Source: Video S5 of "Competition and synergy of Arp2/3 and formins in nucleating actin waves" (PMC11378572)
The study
The authors use TIRF microscopy of the ventral cortex of living RBL-2H3 cells (a rat basophilic leukemia mast cell line) to ask how actin regulators, including Cdc42, formins and the Arp2/3 complex, are related in cortical actin dynamics.

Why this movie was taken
It belongs to the experiments that disturb F-actin with cytochalasin-D, a drug that blocks filament barbed ends. The cells had about 22 h in the drug (2 µM on the frame label) and were then imaged in growth medium. Two panels show the same field. Left: Cdc42 BD-GFP, a biosensor for endogenous active Cdc42, stably expressed. Right: LifeAct-mRuby, an F-actin reporter, transfected. Both are grayscale with an inverted lookup table, so darker means more signal. One frame every 3 s; the printed clock runs from 22:00:00 to 22:10:00 (hh:mm:ss) after drug addition. Scale bar 10 µm.

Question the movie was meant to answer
After long cytochalasin-D treatment, how do the active Cdc42 and F-actin signals at the cortex behave over time, and how do they compare with each other?

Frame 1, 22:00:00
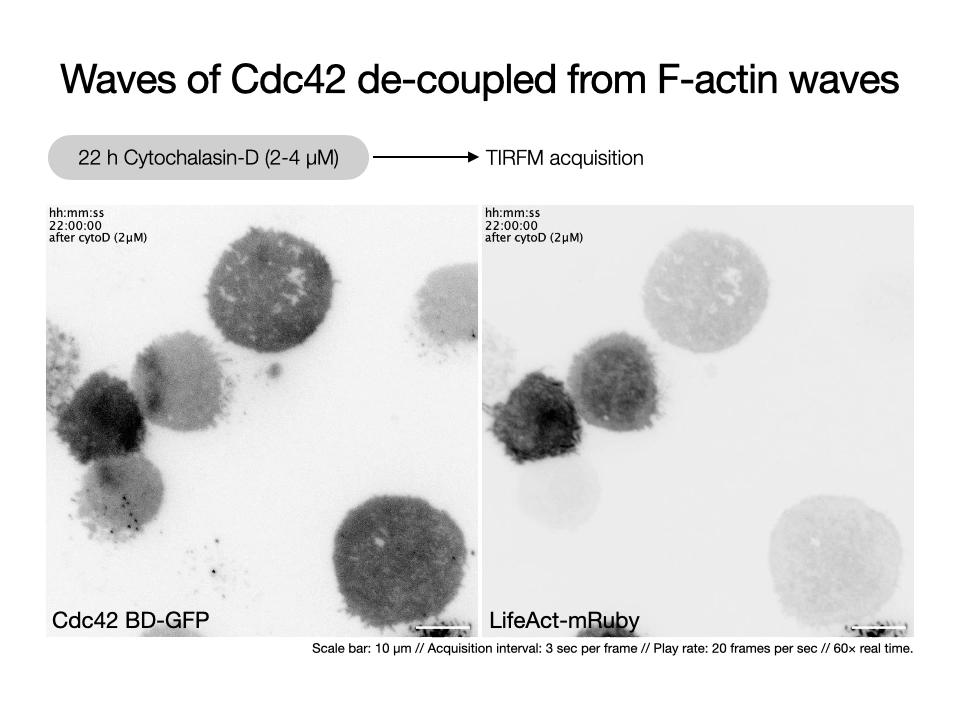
The system is the ventral cortex of RBL-2H3 mast cells: the plasma membrane facing the glass and the thin actin network beneath it. GTP-loaded Cdc42 sits on this membrane and recruits nucleators: N-WASP activates Arp2/3 to build branched actin, while formins elongate unbranched filaments. In untreated mast cells, active Cdc42 and F-actin can travel as joint cortical waves, with actin and its partners thought to feed back on Cdc42. Cytochalasin-D caps barbed ends, so this experiment asks whether Cdc42 can still pattern itself when actin assembly is impaired.

After 22 h in drug, the cells remain attached with rounded footprints, some edged by short spikes or fringes, and LifeAct still marks cortical F-actin, so the network has not vanished. Active Cdc42 is already polarized in one mid-sized cell, forming a band along the side near its neighbour, whereas LifeAct there is mottled across the footprint without an obvious matching band. The cell below the neighbour also has a Cdc42-rich patch. The two largest cells show more even Cdc42 signal; their weak LifeAct may simply reflect low transfection. Gaps shared by both reporters probably mark membrane lifted from the glass. One frame cannot show whether the band is a travelling wave.

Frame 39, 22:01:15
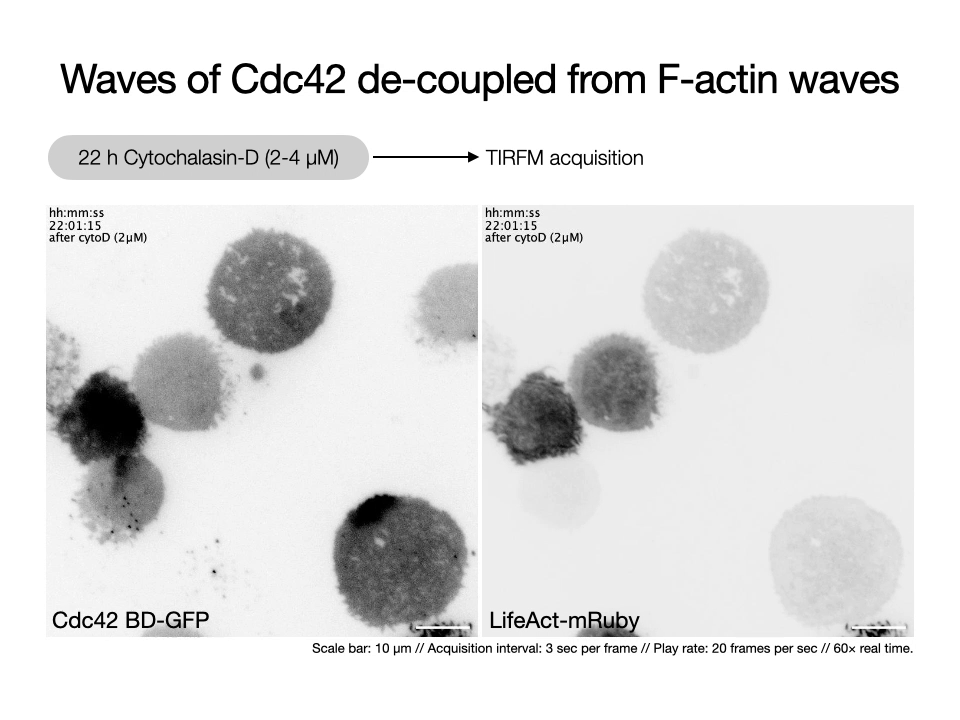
Active Cdc42 is behaving as an excitable membrane system: patches ignite, shift and die within tens of seconds despite the drug. The upper large cell activates Cdc42 at its far edge by 22:00:12. After that patch fades, another builds on the side near its neighbour, reaches the lower margin by 22:00:48 and weakens inward by 22:01:15. The lower large cell lights up at one side by 22:00:36, then on the opposite shoulder, where activity shifts several micrometres along the rim in about 12 s. The small cell fires on its free flank at 22:00:54, and the wave reaches the contact by 22:01:12.

The fringed cell, with the strongest LifeAct, raises Cdc42 across much of its footprint at 22:00:09, 22:00:42 and 22:01:15, one pulse every 33 s, while its LifeAct texture shows no visible matching pulse, the clearest sign here of uncoupling. The mid-sized cell's band moves inward and is lost within about 24 s, also without a matching LifeAct change. Weak LifeAct in the large cells makes their lack of actin patches less conclusive. Probably GEF-driven positive feedback ignites Cdc42 and delayed inactivation ends each pulse, without needing a matching burst of actin assembly.

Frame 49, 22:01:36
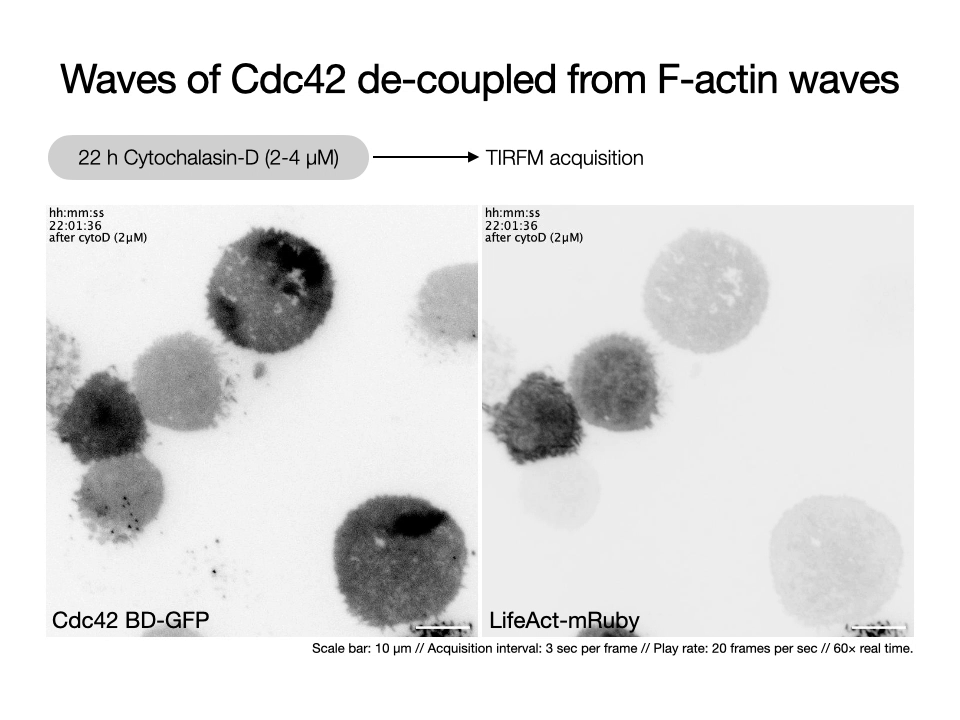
Active Cdc42 now propagates as travelling waves. In the lower large cell, the patch runs along the rim from one shoulder past the top, about 8 µm in 21 s (roughly 0.4 µm/s), then pulls away from the edge into the footprint. The footprint and its gaps stay put, so activation is spreading through the membrane rather than the membrane moving. It may spread by relay, or as a phase wave in which neighbouring sites fire in sequence, as proposed for mast-cell cortex (PMC5762918). Cortex behind the patch falls to baseline, suggesting a refractory state, perhaps GAP-driven inactivation or exhausted activator, that keeps the wave moving forward.

The upper large cell's faint patch drifts to the rim. A separate focus ignites near the top between 22:01:24 and 22:01:30 and spreads along that side, and another appears across the cell by 22:01:36, so several sites can fire independently. The small cell's wave, which came from its free flank, passes beneath the contact with the fringed cell, moves to the opposite flank and vanishes.

The fringed cell's cell-wide Cdc42 activity subsides to a central patch while its strong LifeAct texture persists, a second informative case of uncoupling.

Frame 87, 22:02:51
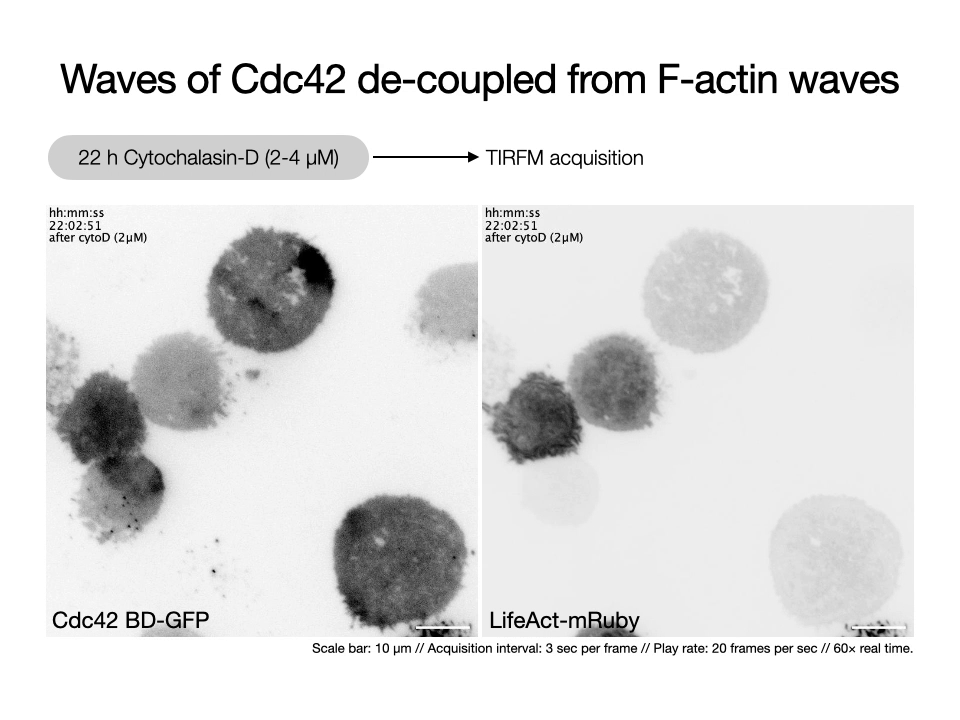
The cortex completes a cycle of firing, recovery and re-firing. In the lower large cell, the inward-moving Cdc42 wave shrinks and fades near the footprint's centre just after 22:02:00. The membrane then stays quiet through about 22:02:30 before Cdc42 reactivates on one shoulder and, by 22:02:51, along the lower margin. The upper large cell also subsides to a small interior remnant, then a rim patch ignited at 22:02:27 spreads and splits into two by 22:02:39; these collapse within 12 s as another ignites on the opposite rim, where activity was high 75 s earlier. That membrane has therefore recovered within 75 s, consistent with a temporary refractory state. Strong pulses favour the rim, so inhibition may last longer, or activator be scarcer, in the interior.

The fringed cell pulses twice: Cdc42 fills the half beside its mid-sized neighbour by 22:02:00, subsides, and surges again at 22:02:33, while its LifeAct texture shows no visible matching surge. The mid-sized cell's faint shifting Cdc42 patches likewise lack an obvious actin counterpart, strengthening the case for uncoupling. The small cell reactivates Cdc42 beneath its contact and on one flank, but its LifeAct is too weak to test this.

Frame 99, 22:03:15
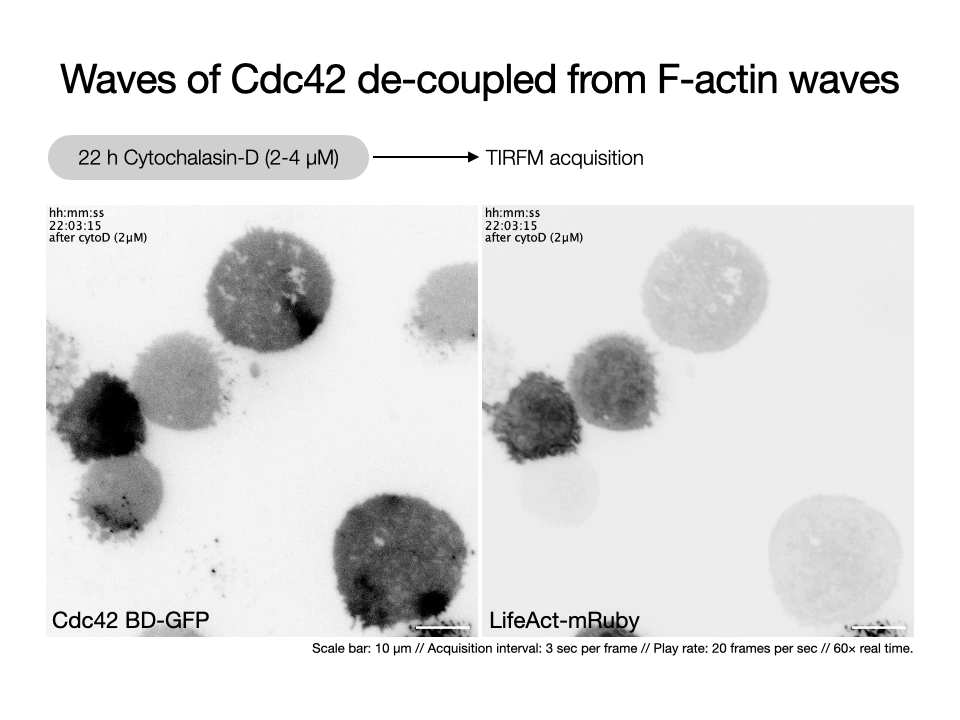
Active Cdc42 now crosses these drug-treated cells in several wave forms. In the upper large cell, activity runs around the rim from its upper shoulder to its lower flank, roughly 10 µm in 24 s, close to the speed measured earlier and leaving near-baseline cortex behind. A separate interior focus flares near the top, moves across the footprint to the gaps and meets the inner side of the rim wave by 22:03:12. In the small cell, activity beneath the contact forms a band that sweeps across the footprint, about 9 µm in 27 s, and reaches the far rim by 22:03:15, so the rim preference noted earlier is not universal. The lower large cell fires two lower-margin patches, which weaken or shift inward, while its top rim ignites briefly.

The fringed cell builds from a central patch to an almost cell-wide surge by 22:03:15, about 40 s after its last. Its LifeAct shows no comparable rise, arguing against membrane simply approaching the glass and further supporting uncoupling. Probably Cdc42 activation spreads through GEF-based feedback, or through a gradient in local firing times, with slower inhibition setting the recovery time.

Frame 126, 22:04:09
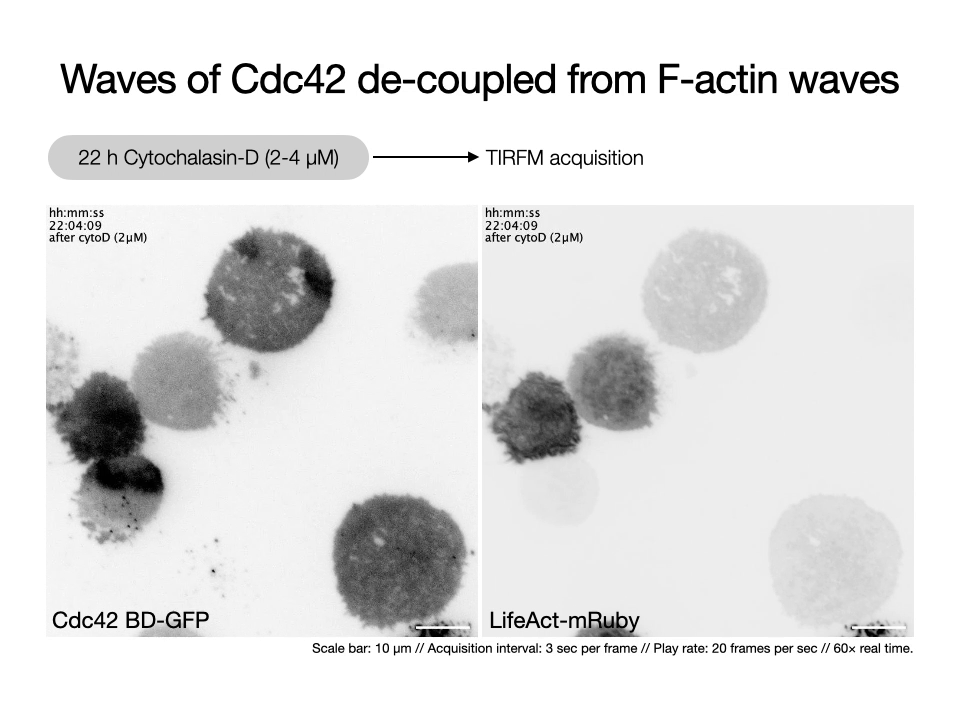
Cdc42 waves now collide and extinguish, which is expected of an excitable membrane with a refractory state. In the upper large cell, a new focus ignites on the rim near the mid-sized neighbour at 22:03:24 while the older wave moves along the lower margin. They converge into one broad patch by 22:03:42, leaving only faint interior remnants nine seconds later. Neither front visibly passes through the other, probably because each meets membrane the other has just inactivated. The opposite rim then fires at two sites by 22:04:09.

In the lower large cell, rim activity approaches one flank from both directions; the remaining Cdc42 moves inward by 22:04:00 and dies, leaving the footprint quiet.

The fringed cell peaks at 22:03:21 and falls by 22:03:33; a weaker pulse then starts at its far end and travels to the contact with the small cell by 22:04:00. The small cell activates beneath that contact at the same time and forms a band within 9 s, which could be coincidence or a contact signal. The fringed cell's LifeAct texture stays strong without a visible matching pulse, further supporting uncoupling.

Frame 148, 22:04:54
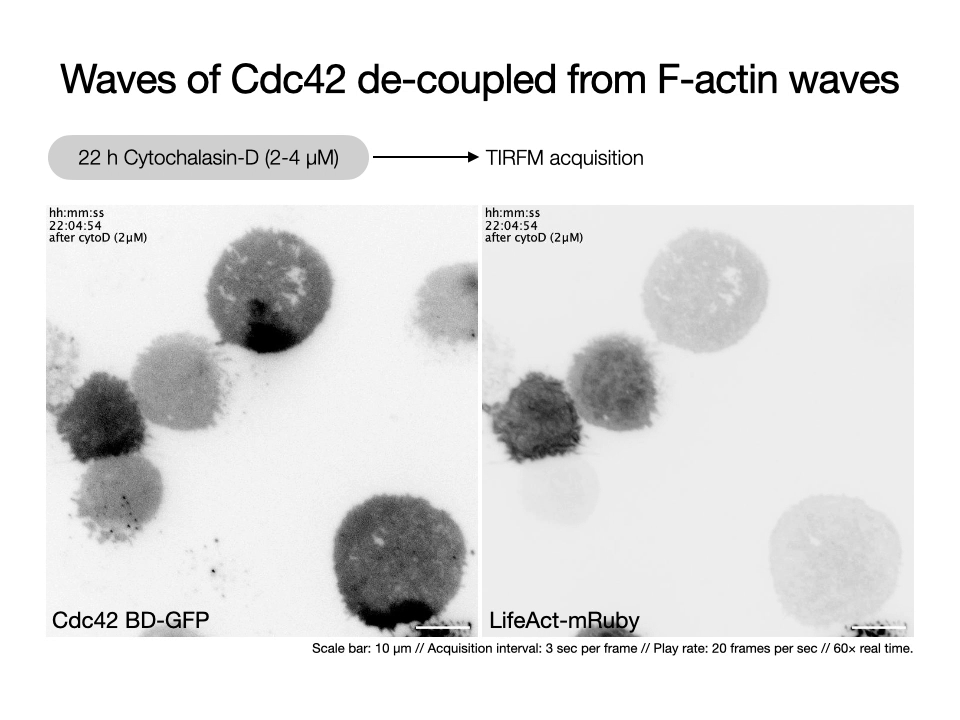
The cortex suggests that a dying wave can seed the next one. In the upper large cell, the Cdc42 patches on the top and far rims strengthen by 22:04:18, move inward and dwindle to a faint interior remnant by 22:04:39. Unlike earlier remnants, this one apparently rekindles: a nearby interior focus grows by 22:04:45 and reaches the lower margin by 22:04:54. That margin fired about 70 s earlier, so it has probably left its refractory state.

The small cell's Cdc42 band sweeps from the contact to the opposite rim, roughly 10 µm in 30 s, breaks into flank patches and dies there, presumably with no excitable membrane left ahead. After about 30 s of quiet, the lower large cell re-fires on one flank and activity spreads along its lower margin.

The fringed cell peaks again near 22:04:27, about 30 s after its last pulse. This cell therefore recovers faster than the upper large cell, whose margin took about 70 s to re-fire. Its LifeAct texture shows no visible matching pulse, so this cycle also proceeds without an obvious change in bulk F-actin.

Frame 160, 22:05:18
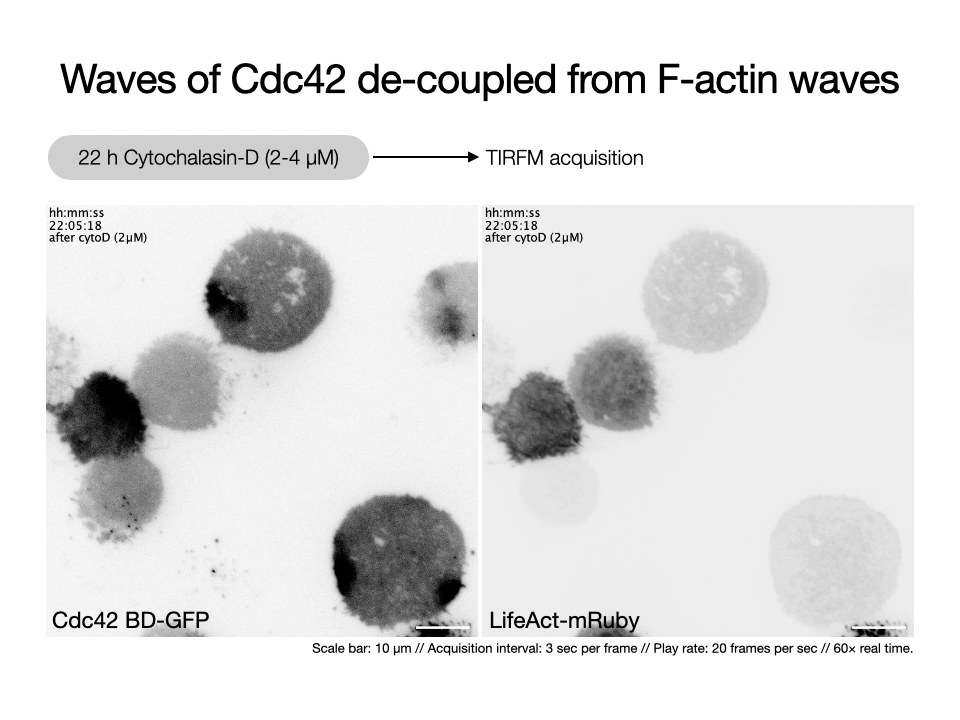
Active Cdc42 can split into fronts that travel apart along the rim, as expected when membrane is refractory behind a wave but excitable ahead. In the lower large cell, activity broadens along the lower margin until 22:05:00, then divides by 22:05:03. One patch climbs the near flank, about 5 µm in 15 s; the other moves inward and fades by 22:05:12. The opposite flank then fires by 22:05:18, perhaps seeded by that remnant or as a new focus.

The upper large cell's lower-margin patch collapses within 6 s, but a rim focus beside it ignites at 22:05:03. This grows and moves along the side facing the neighbour, again at roughly 0.4 µm/s.

The fringed cell surges again by 22:05:15, about 48 s after its last peak: the pulse starts beside the small cell near 22:04:54 and moves to the side facing the mid-sized cell, so it travels. Its LifeAct texture shifts slightly, with no matching patch. The mid-sized cell stays quiet in Cdc42 despite abundant F-actin, so retained actin alone does not trigger a pulse.

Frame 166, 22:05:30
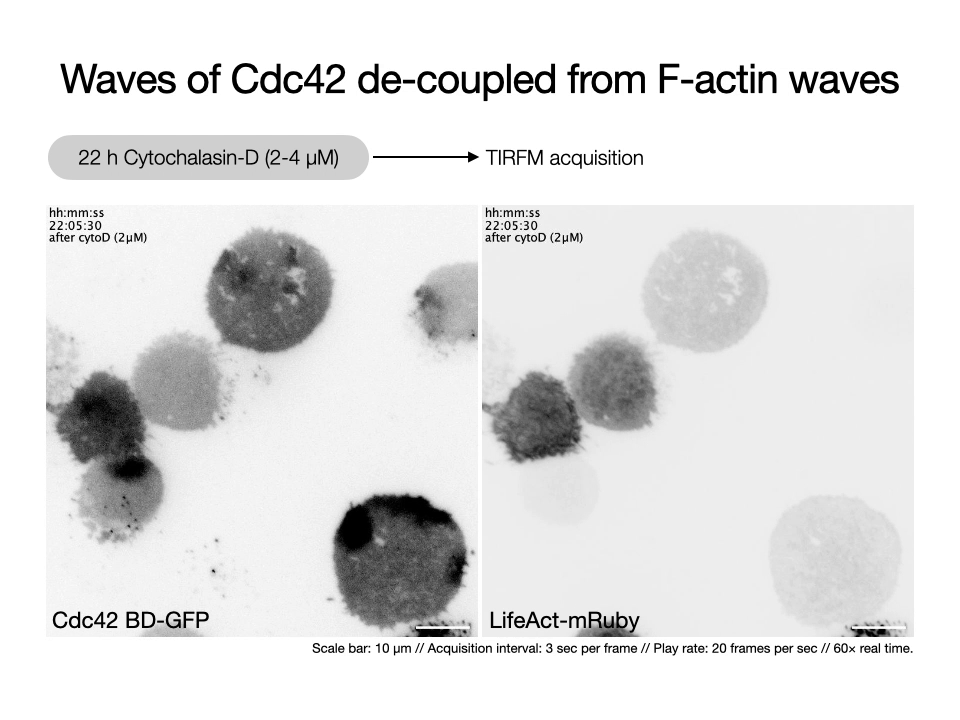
Active Cdc42 spreads in the lower large cell from two places at once. The flank patch climbs to the upper shoulder, about 7 µm in 12 s and somewhat faster than earlier waves, rounding up and pulling inward on the way. Meanwhile a thin strip of top rim, only about 3 µm long at 22:05:15, lengthens to about 11 µm by 22:05:21 and then thickens. Each end advances at roughly 0.7 µm/s, so outward spread from one focus is enough to explain it, at a speed above the earlier 0.4 µm/s. That stretch had probably recovered well and crossed threshold easily. The opposite flank weakens.

The upper large cell's rim patch collapses within 3 s to a small focus that moves up and inward and weakens, while faint foci appear near the gaps across the footprint.

The small cell re-fires beneath its contact by 22:05:30, about 90 s after its last ignition there, supporting a primed site. The fringed cell's surge subsides while its LifeAct texture persists, so Cdc42 inactivation again proceeds without visible actin loss.

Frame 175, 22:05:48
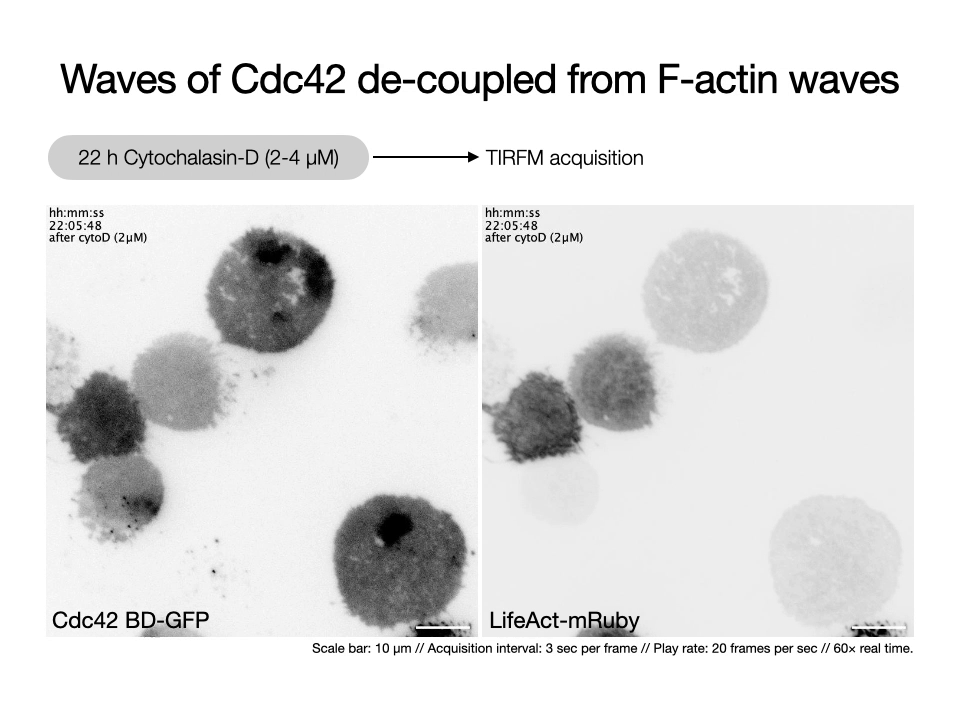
Active Cdc42 waves fuse, annihilate and cross the cell interior. In the lower large cell, the shoulder patch meets the top-rim activity by 22:05:33, and the rim between them then clears. One part pulls inward to become a compact interior patch. On the opposite flank, Cdc42 activity strengthens by 22:05:39, probably as the top-rim activity joins the patch already there, then disappears between 22:05:42 and 22:05:48, much faster than it built up.

In the upper large cell, the faint foci gather into a central patch beside the gaps by 22:05:39. As it disperses, patches appear at the top and far rims by 22:05:48. Those rims last fired about 90 s ago, so the wave may have spread outward into recovered membrane, though independent ignition is possible.

The small cell's wave runs from its contact down one flank, about 8 µm in 18 s, again near 0.4 µm/s, and fades. The fringed cell fires only a small local pulse on the side away from the small cell at 22:05:33, then declines; its LifeAct texture persists, so the uncoupling holds.

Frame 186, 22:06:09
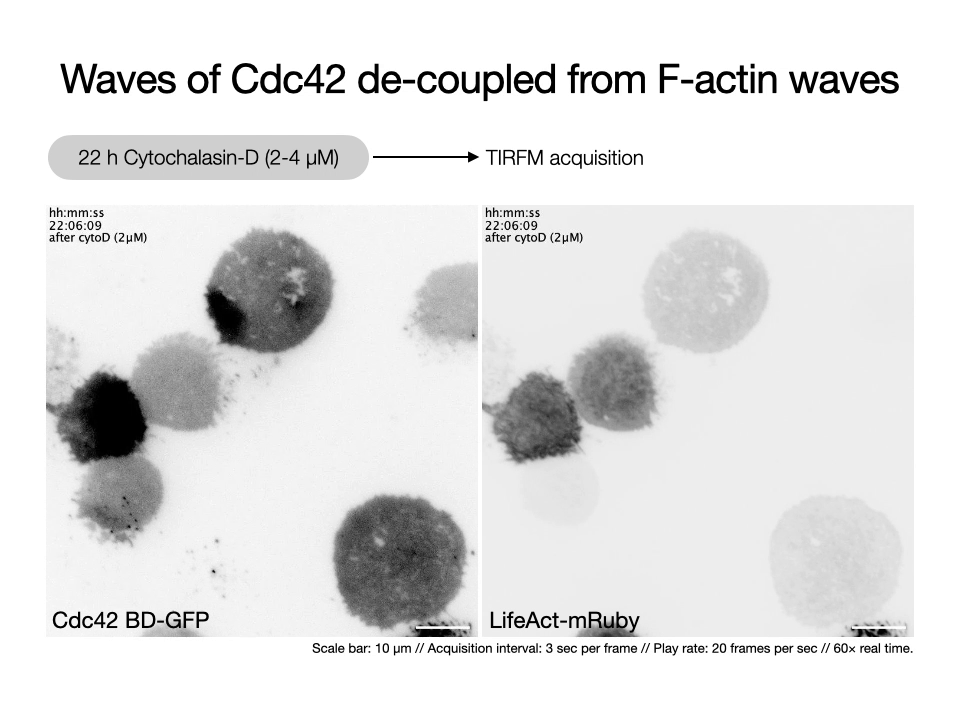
Active Cdc42 in the upper large cell joins into one broad front and then separates, showing again that recovered membrane re-fires while spent membrane falls silent. As the top-rim patch dies, the far-rim patch strengthens and the lower margin ignites, and by 22:06:00 they form one crescent. By 22:06:06 the lower margin has cleared, leaving a strong patch on the side facing the neighbour and a weaker one that retreats toward the gaps and fades. Activity shifted over 10 µm around the rim in about 12 s, too fast for the usual 0.4 µm/s, so several stretches probably crossed threshold nearly together. This margin fired about a minute earlier.

In the lower large cell, the interior patch drifts toward the centre, shrinks and dies, leaving a quiet footprint. The small cell's flank patch also dies.

The fringed cell surges across most of its footprint by 22:06:09, about 54 s after its last large surge and 36 s after the small local pulse. Its strong LifeAct shows no visible matching rise, so uncoupling holds.

